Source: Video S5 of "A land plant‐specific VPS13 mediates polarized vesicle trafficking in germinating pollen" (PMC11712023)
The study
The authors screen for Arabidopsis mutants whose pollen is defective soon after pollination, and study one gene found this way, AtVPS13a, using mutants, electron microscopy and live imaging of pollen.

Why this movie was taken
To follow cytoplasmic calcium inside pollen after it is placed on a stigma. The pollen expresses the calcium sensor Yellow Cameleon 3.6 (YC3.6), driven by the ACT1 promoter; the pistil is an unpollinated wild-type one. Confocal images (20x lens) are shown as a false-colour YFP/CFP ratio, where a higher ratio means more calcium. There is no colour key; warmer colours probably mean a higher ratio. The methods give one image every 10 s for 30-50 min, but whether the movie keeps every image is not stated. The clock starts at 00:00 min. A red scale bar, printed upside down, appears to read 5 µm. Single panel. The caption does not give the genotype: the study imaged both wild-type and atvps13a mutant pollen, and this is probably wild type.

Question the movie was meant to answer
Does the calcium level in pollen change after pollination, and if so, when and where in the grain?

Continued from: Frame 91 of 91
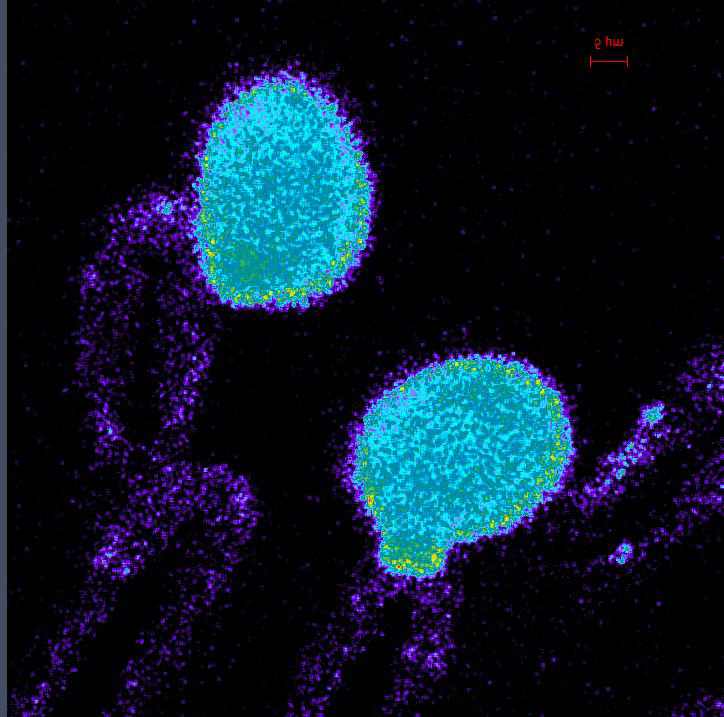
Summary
Each grain rehydrates against a papilla, lowers a raised calcium level throughout its cytoplasm, then produces brief calcium rises at one papilla-facing region of its cortex. The lower grain's YC3.6 ratio falls mainly by 04:00 and its first local pulse comes at 04:50. The upper grain's ratio first climbs slightly, clears by about 06:50 and fires at 07:50. These first pulses rise within 10-20 s and largely fade within 40 s, probably because channels open briefly and pumps and buffers contain most of the calcium. Both sites then become active again: the lower grain's weakly from about 09:20, clearly at 12:10-12:30 and weakly near 13:30; the upper grain's at 11:40, followed by a modest patch that persists. Both grains round up from a length:width ratio near 1.9, the lower until about 09:30 and the upper until about 11:00, consistent with water uptake. The upper grain squares off at its calcium site from 11:40 but forms no tube. The lower grain begins to taper at its site from about 13:30, gains a calcium-rich cap at 14:00, and by 15:00 has a short tube with high calcium inside. The tip calcium probably guides secretion while turgor drives the tube out.

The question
Yes: calcium changes in both time and place. The ratio first falls across the whole grain (compare frames 1 and 25 for the lower grain, 25 and 47 for the upper). It then rises repeatedly on the papilla-facing side (frames 30, 48 and 71; also about 74-76), and finally concentrates in the emerging tube (frames 85-91). The movie answers when and where clearly for these two grains, but only partly in general: only one germinates, the clock may not start at the moment of contact, and the genotype is unstated. It cannot show whether calcium causes germination or where the calcium comes from. In the authors' in vitro movie with another calcium sensor (Video S4), calcium also rises repeatedly at one pole of a grain with no papilla, so a local site does not require papilla contact.

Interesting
1. Hydration may time the calcium programme. The upper grain trails the lower by about three minutes in both rounding and calcium, and both grains clear their calcium at a length:width ratio of about 1.7-1.6 and first fire at about 1.5. Other work found that faster-hydrating grains germinate sooner, almost always after the ratio drops below 1.4 (PMC7210763), and that hypo-osmosensitive channels drive calcium spiking in rehydrating pollen (PMC11136663). Moderate confidence in the match, low in the cause, with two grains. Test: vary humidity, use osca2.1/osca2.2 pollen, and include pH and calcium-insensitive sensor controls.

2. The lower grain's body moves about 3 µm away from its papilla, starting near 12:20, more than a minute before a taper is visible, while the papilla moves much less. The site may push on the papilla before a tube can be seen, or the grain may roll. The shift is clear, the mechanism uncertain. Test: image in three dimensions with a papilla-wall marker, using softened or stiffened walls.

3. The upper grain's second pulse, its sudden tilt and the squaring of its calcium site all begin within 10 s, and the corner, about 2 µm proud of the outline, remains for over three minutes. It could be an early bulge that stalls, or a shape set by contact; rotation could exaggerate it. Low confidence. Test: longer three-dimensional imaging with a grain-wall marker.

